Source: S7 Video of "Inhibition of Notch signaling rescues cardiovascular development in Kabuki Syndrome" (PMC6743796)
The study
The authors made zebrafish mutants for kmt2d, the gene most often mutated in Kabuki Syndrome, and examine heart and blood vessel development, including the effect of DAPT, a drug that blocks Notch signalling.

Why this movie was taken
It is the wild-type, solvent-only (DMSO) control in a set of four comparing wild-type and kmt2d mutant embryos with and without DAPT. Embryos were treated from 1 to 2 days post fertilization (dpf), washed, anaesthetised, mounted in agarose and filmed live from 2 dpf. The kdrl:GFP transgene marks endothelial cells (vessels and heart lining); the image is grayscale and inverted, so GFP is dark. Single panel, confocal maximum projection, side view of the aortic arch region, head to the left. Images were taken every 20 min for a stated 10 h; the file has only 20 frames and no clock, so exact times are unsure. Scale bar 50 µm.

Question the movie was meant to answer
How do the vessels and endothelial cells of the aortic arch region behave over this period in a control embryo?

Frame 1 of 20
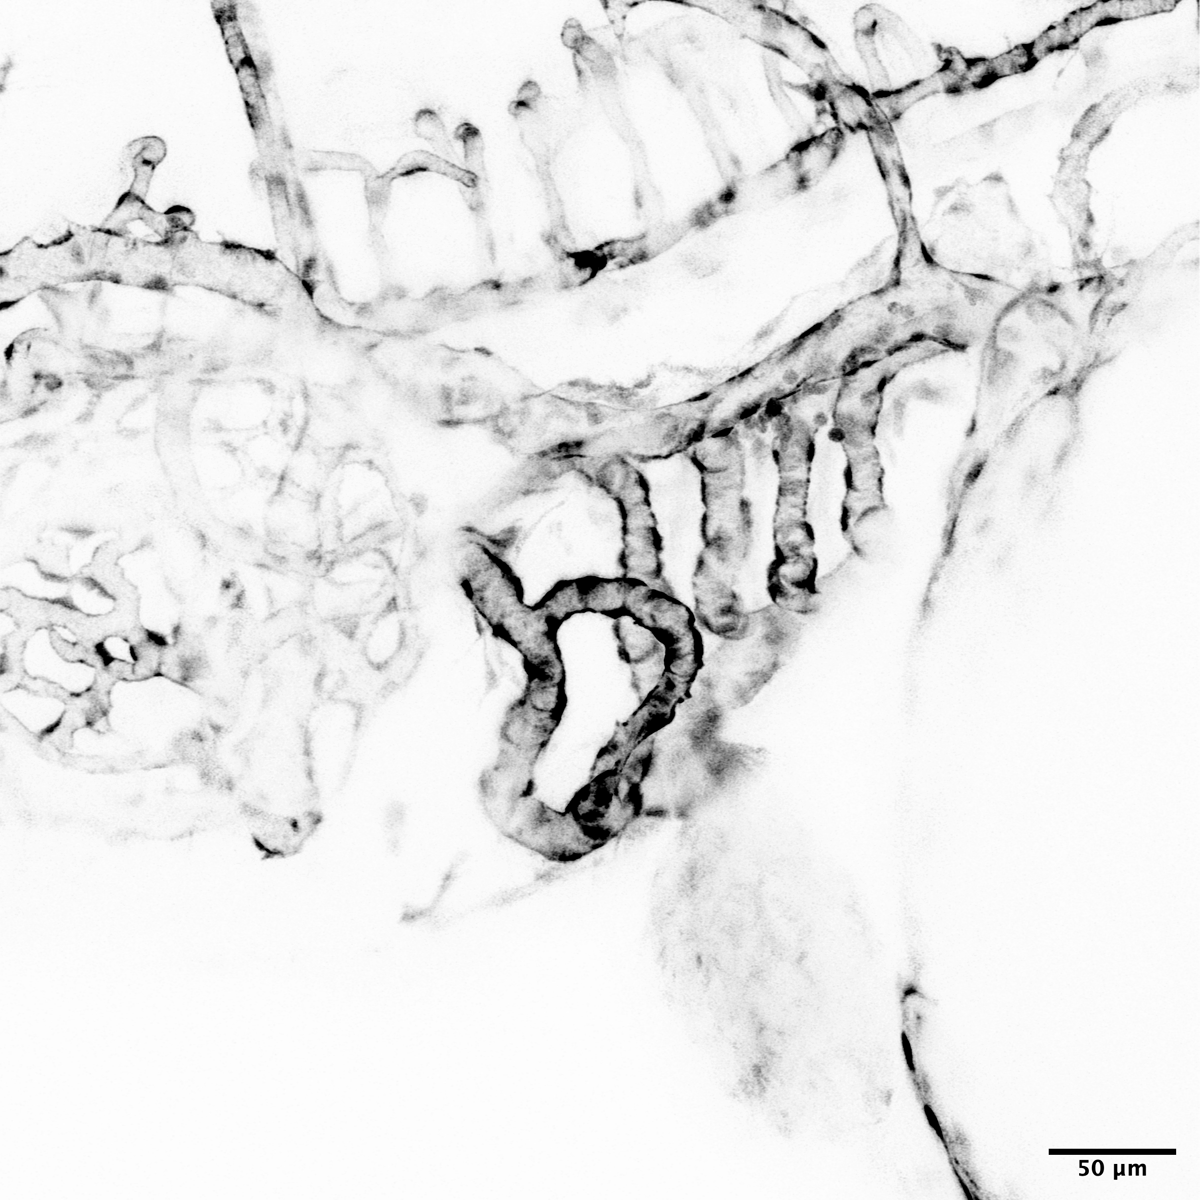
The aortic arches carry blood leaving the heart through the ventral aorta, up the pharynx to the paired lateral dorsal aortae, and on to the head and trunk. In zebrafish the posterior arches arise from clustered progenitors that sprout dorsally around 48 h and form tubes by about 60 h, with arches 5 and 6 lumenised and perfused soon after 50 h (PMC10114070); they later supply the gills. Notch normally restrains sprouting and supports arterial identity. Kmt2d is a histone H3K4 methyltransferase, and the four-movie set asks whether its loss disturbs vessel growth through Notch. This solvent-treated wild type provides the baseline.

The arch system is already well built. Four roughly parallel vessels, probably arches 3 to 6, have kdrl:GFP-rich walls around paler centres, suggesting open lumens. The more posterior ones appear shorter, with rounded lower ends, consistent with later formation. The broad vessel across their upper ends runs beneath the ear and joins the large vein entering the yolk, so it is probably the primary head sinus, a vein, overlapping the deeper lateral dorsal aorta. In front, a strongly labelled loop is probably the first arch with its opercular/hyoid branch. Ventral diffuse signal likely comes from the heart, blurred by beating or depth.

Dorsally, sprouts rise from what is probably the primordial hindbrain channel, some with bulbous tips, so brain angiogenesis is under way. Small rounded GFP-positive cells sit between the upper ends of the posterior arches; their fate is unknown. One frame cannot show flow or migration.

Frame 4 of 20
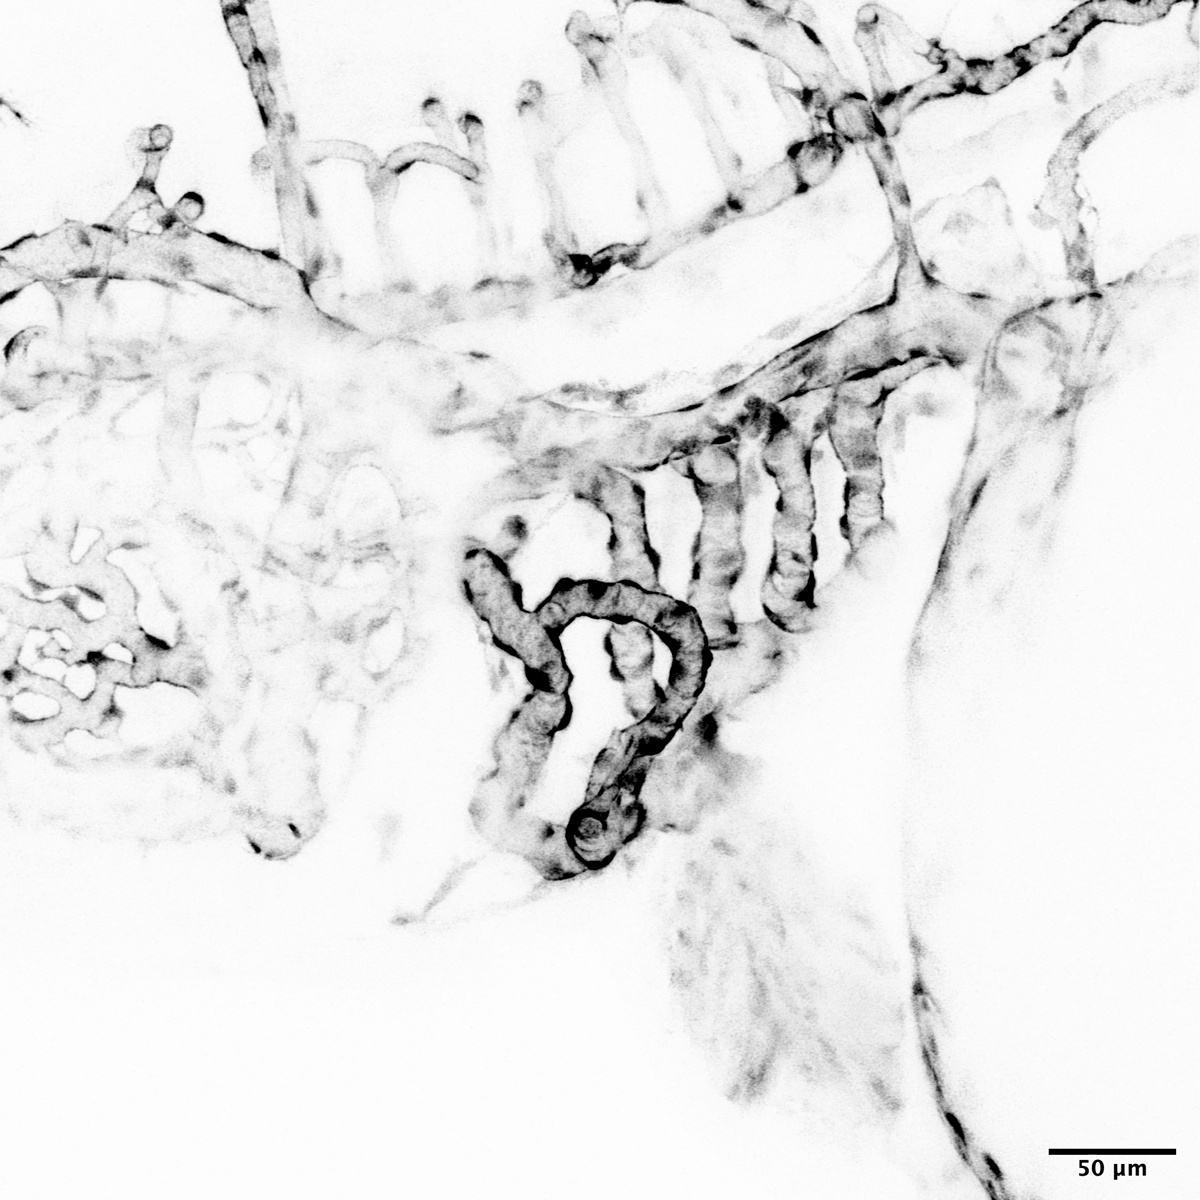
The wild-type arch system holds its layout over this interval, roughly an hour at the stated spacing. The four posterior arches keep their positions and paler centres, with no new sprouts or lost segments, as expected if these tubes are already established. The rounded lower ends noted earlier may not reflect younger arches: they border diffuse signal that is probably the ventral aorta, so the tubes may simply turn inward there.

The small rounded cells are the active part. They change places at each time point around the upper ends of the posterior arches, and several now sit close together between the second and third of these. Such mobility suggests free cells rather than fixed wall endothelium. They are possibly blood progenitors that retain kdrl:GFP and are gathering at the thymus primordium, which lies dorsal to the arches at about this stage, though macrophages that have taken up GFP are also possible.

The hindbrain sprouts barely extend.

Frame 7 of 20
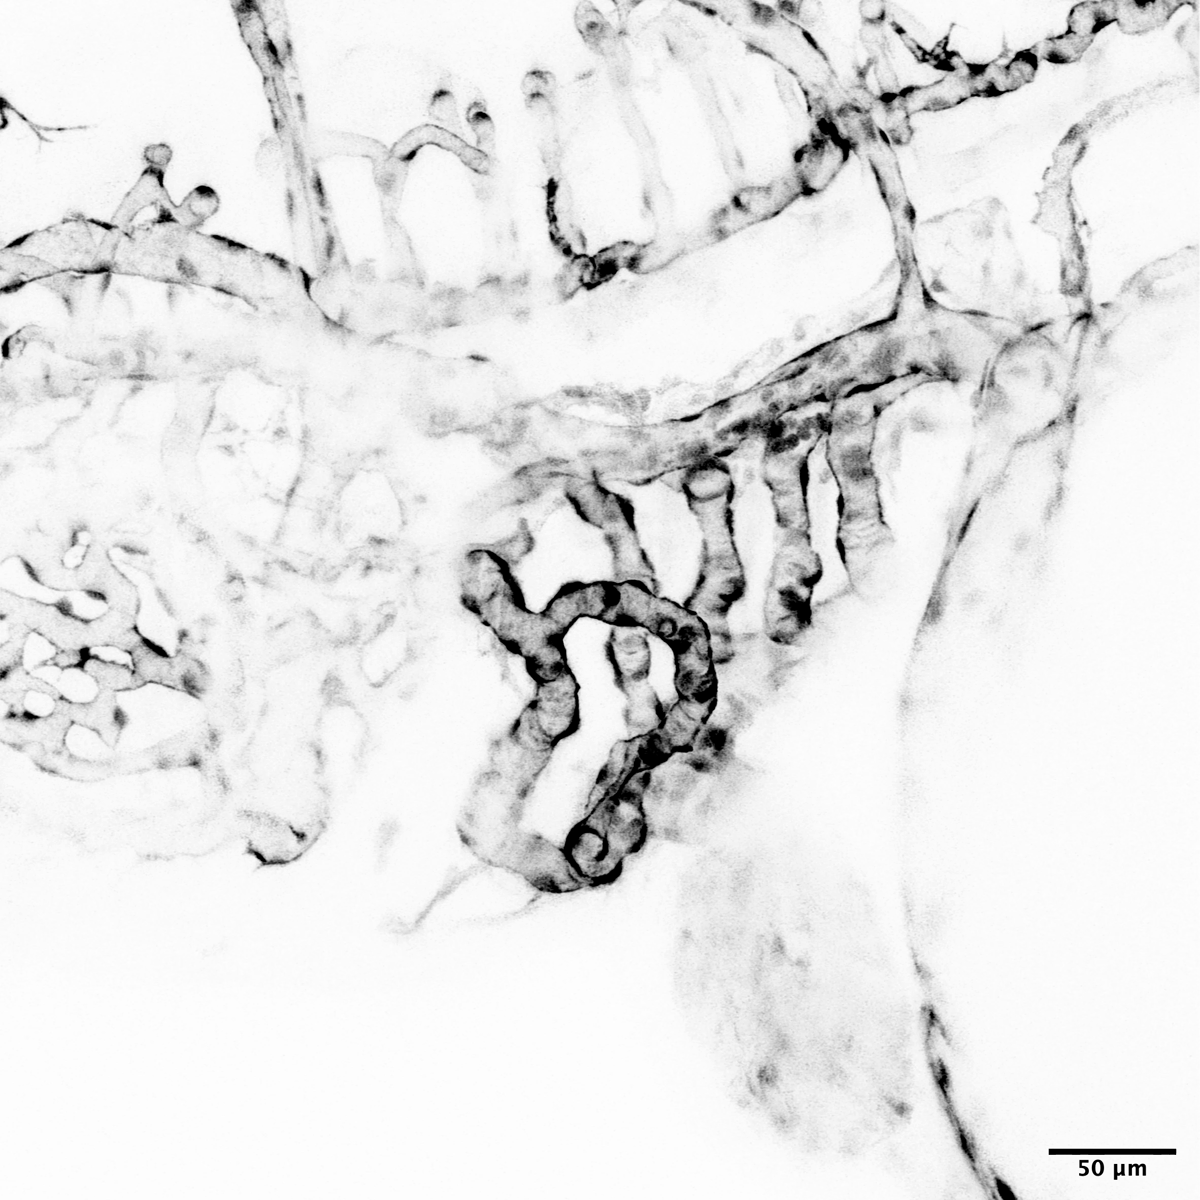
The rounded kdrl:GFP-positive cells beneath the large vessel above the arches change places again and now spread farther back. The compact group between the upper ends of the second and third posterior arches has become a looser row reaching the fourth, and more cells can be told apart. Arrival, division or simple unpacking could each explain this. A group staying here fits the thymus-primordium idea better than random wandering would, but their identity is unproven.

The arch tubes remain continuous and in place, but the second and third each begin to bulge backward near their lower ends, with strong label on the bulging wall, as if endothelium were gathering there to bud or bend. By the front tip of the first-arch loop, a rounded cell gives way to a short projection touching the vessel, perhaps a cell joining it or a small sprout.

Brain angiogenesis is livelier than before. A strongly labelled endothelial cell at the base of one hindbrain sprout first sends up a thin process, then fills a narrow stretch about 25 µm above the base, so it is probably climbing into a paler sprout that already existed. A cell farther forward extends fine branched processes resembling tip-cell filopodia, and a spiky cell lengthens on the rear hindbrain vessel, which is becoming wavy.

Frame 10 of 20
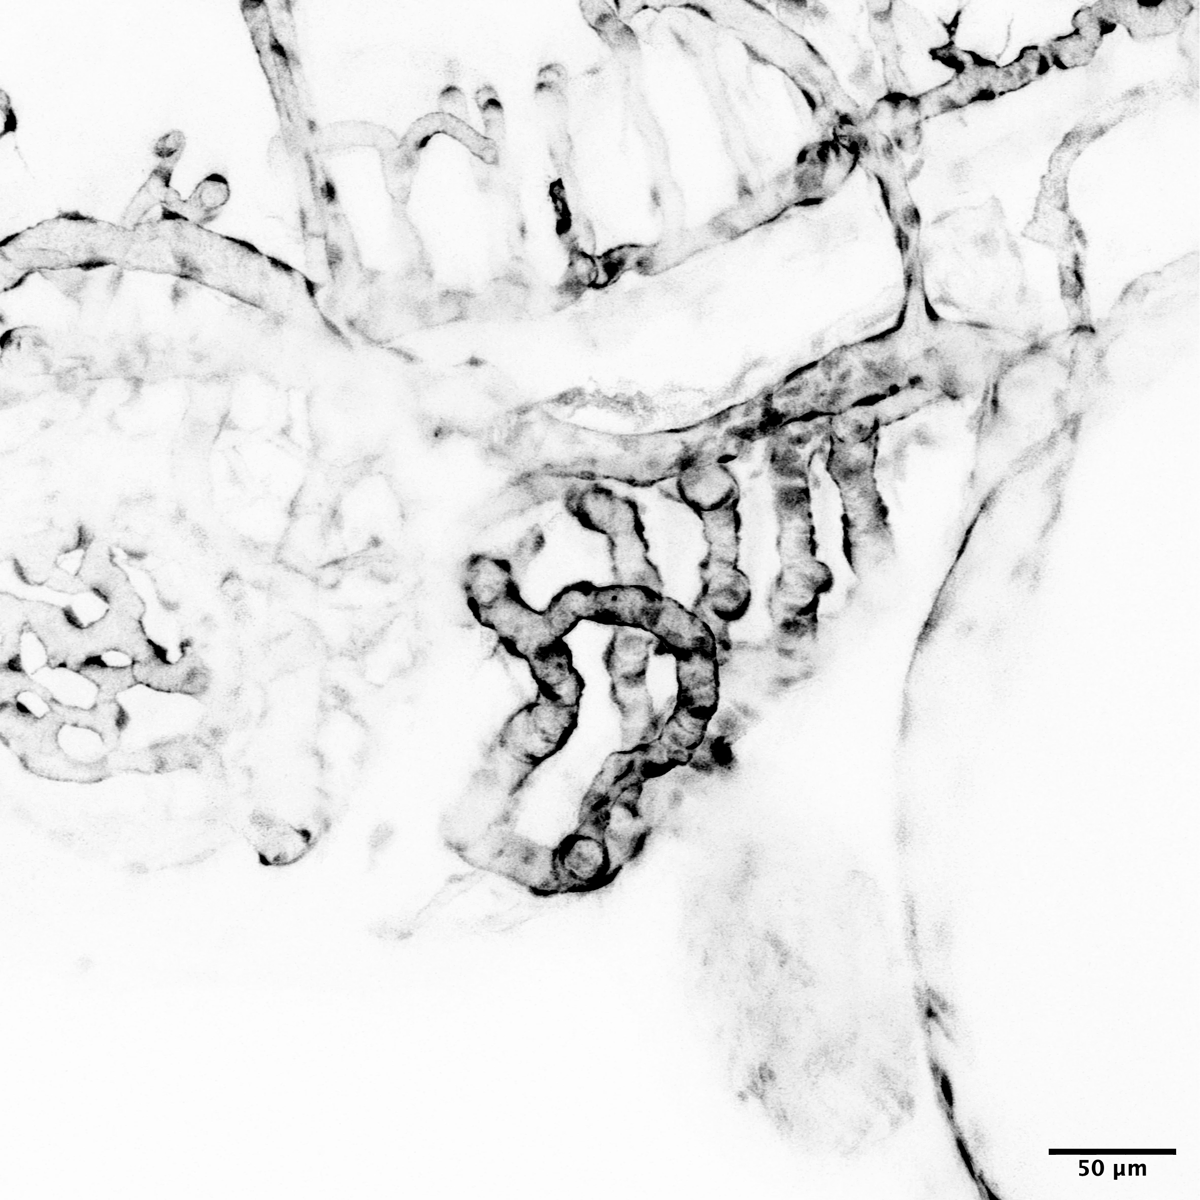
The wild-type arch tubes keep their layout but are remodelling locally. The first of the four posterior arches had a tapered upper end that has rounded into a wide, pale-centred bulb, and the second's has become a fuller ring. The backward bulges low on the second and third grow into rounded knobs. Endothelial rearrangement and rising lumen pressure could both shape a tube like this, though a bend toward the midline seen nearly end-on, or the pulse phase, could look similar.

The rounded kdrl:GFP-positive cells no longer form a dense row at the third arch. Some remain just in front of it, and small ones now lie farther back along the floor of the large vessel. Their arrangement keeps turning over without net build-up, so it adds no support for thymus homing.

In the hindbrain sprout, the strongly labelled cell holds its upper end in place while its lower part lets go of the base and draws up into a compact body, as a cell would when it pulls in its rear between steps of a climb. The forward branched cell has lost its fine processes and shows a blunt front instead. The spiky cell on the rear hindbrain vessel pulls in its forward process while another still points dorsally, so these tip-like cells are still testing directions.

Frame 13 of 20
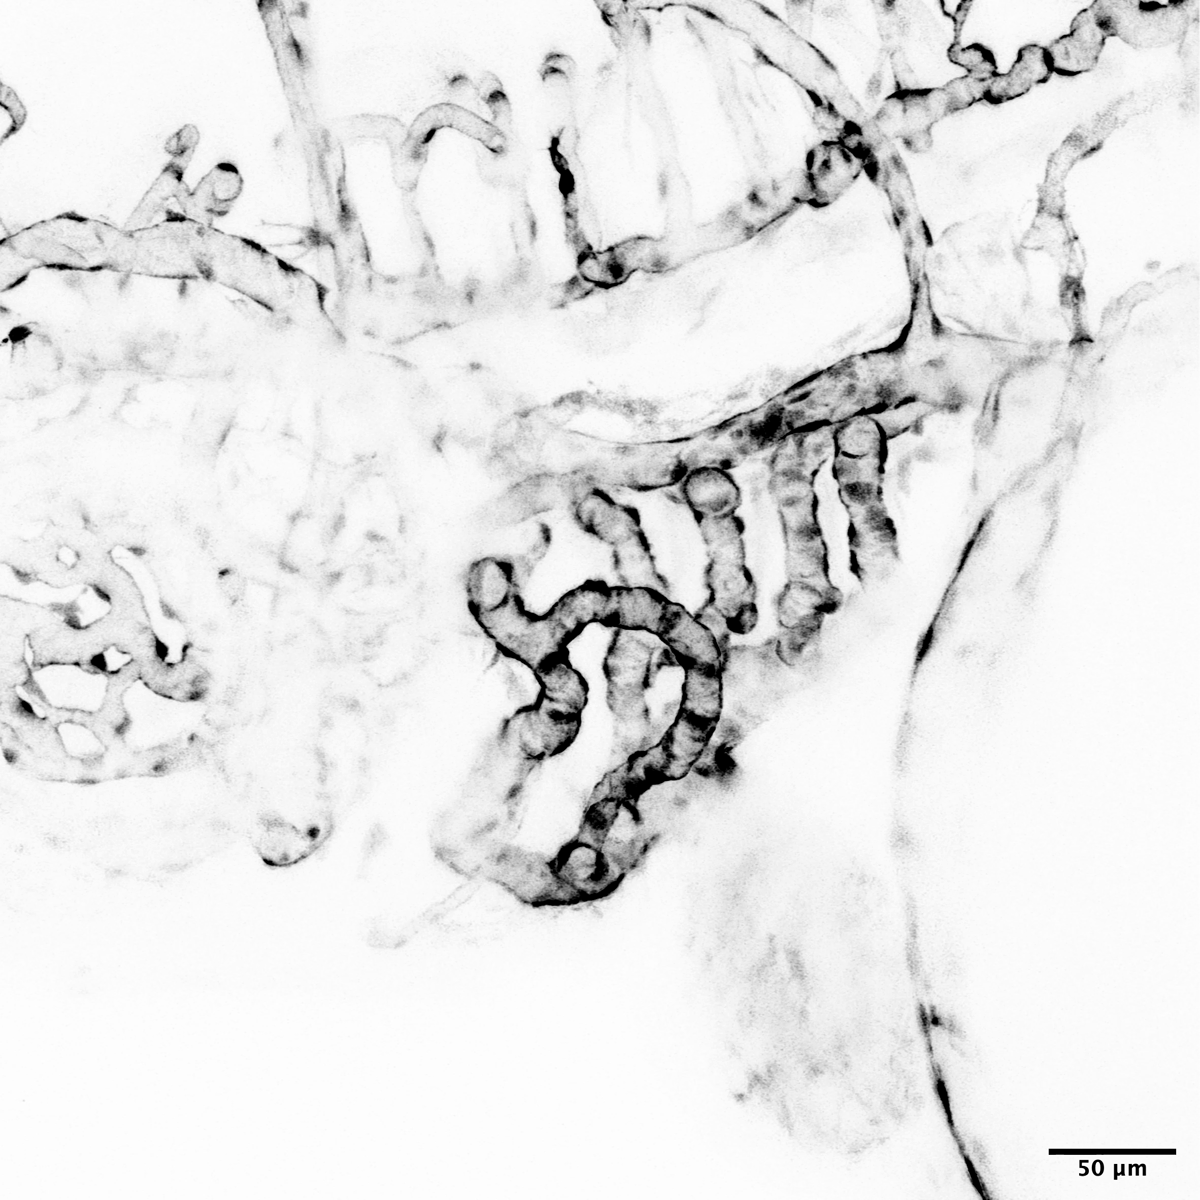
The wild-type arches keep their layout while small branches begin at their lower ends. The knob on the third posterior arch points toward the fourth as a labelled nub, and a short pale-centred branch leaves the front of the second and passes behind the first-arch loop. Just inside the loop, a labelled patch swells and then a streak forms along the rear wall of the first posterior arch, possibly part of the same branch. Upper ends change differently: the first arch's narrows again, so its bulb was not lasting dilation; the second's stays round; and the fourth's shows a smooth, pale-centred cap, possibly its bend toward the lateral dorsal aorta.

Rounded kdrl:GFP-positive cells briefly cluster over the third arch's upper end, then mostly leave it. Others remain along the adjacent large vessel, but the projection cannot separate cells in its wall from cells beside it.

In the hindbrain sprout, the strongly labelled endothelial cell first forks at its leading end, then lengthens and thins, its upper end advancing about 16 µm along the sprout in roughly an hour. The cell is therefore climbing, probably through repeated extension and retraction. Farther back, a spiky cell becomes a smoother, curved process on the beaded vessel, perhaps a sprout maturing.

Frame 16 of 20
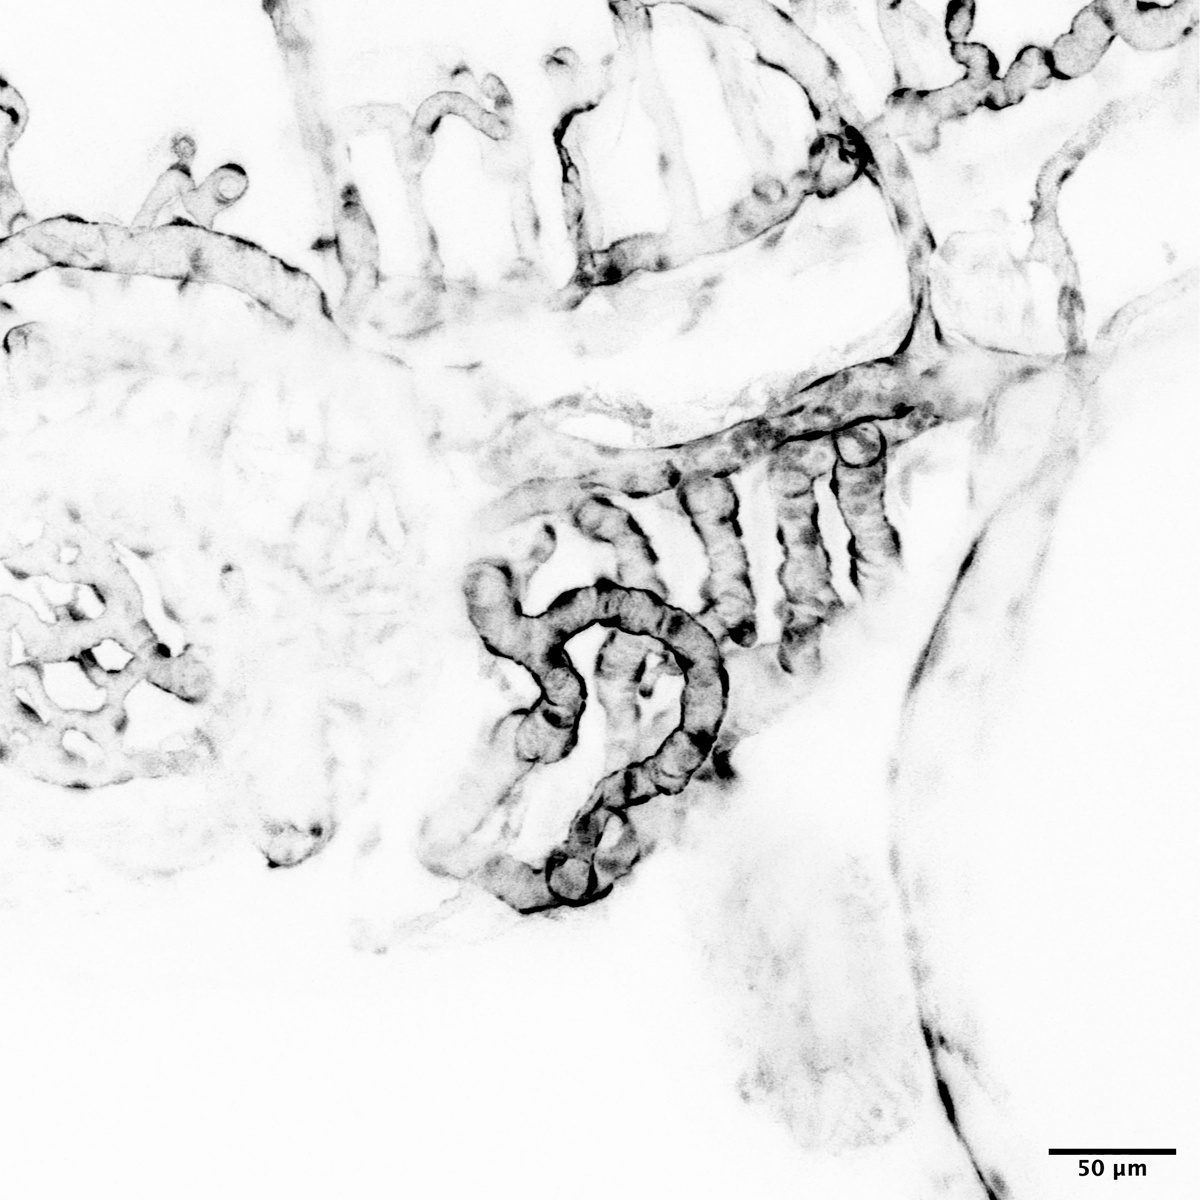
The rounded kdrl:GFP-positive cells now stand out individually over the large vessel above the third and fourth posterior arches, where earlier they were blurred patches. Their discrete, round outlines and changing arrangement argue against flat wall endothelium. Cells carried by flow would probably smear, so these are likelier clinging to a vessel or lying beside it. Thymus-seeding progenitors remain one possibility, though the projection cannot show which side of the wall they occupy.

In the hindbrain sprout, the strongly labelled endothelial cell thins further, its upper end rises about another 13 µm, and its leading process bends back toward the neighbouring vessel. It may be seeking a connection, but none is clearly made. Below it, the labelled stretch takes on two walls around a pale centre, perhaps an opening lumen. Inside the first-arch loop, the labelled streak becomes a short hanging process with a solid knob at its tip. It may be a new sprout, either from the loop or from the small branch passing behind it.

The arches keep their layout, and the third's lower branch still points toward the fourth. The second's ring-like top fades while the fourth's sharpens, again favouring reversible shape or viewing changes over steady widening.

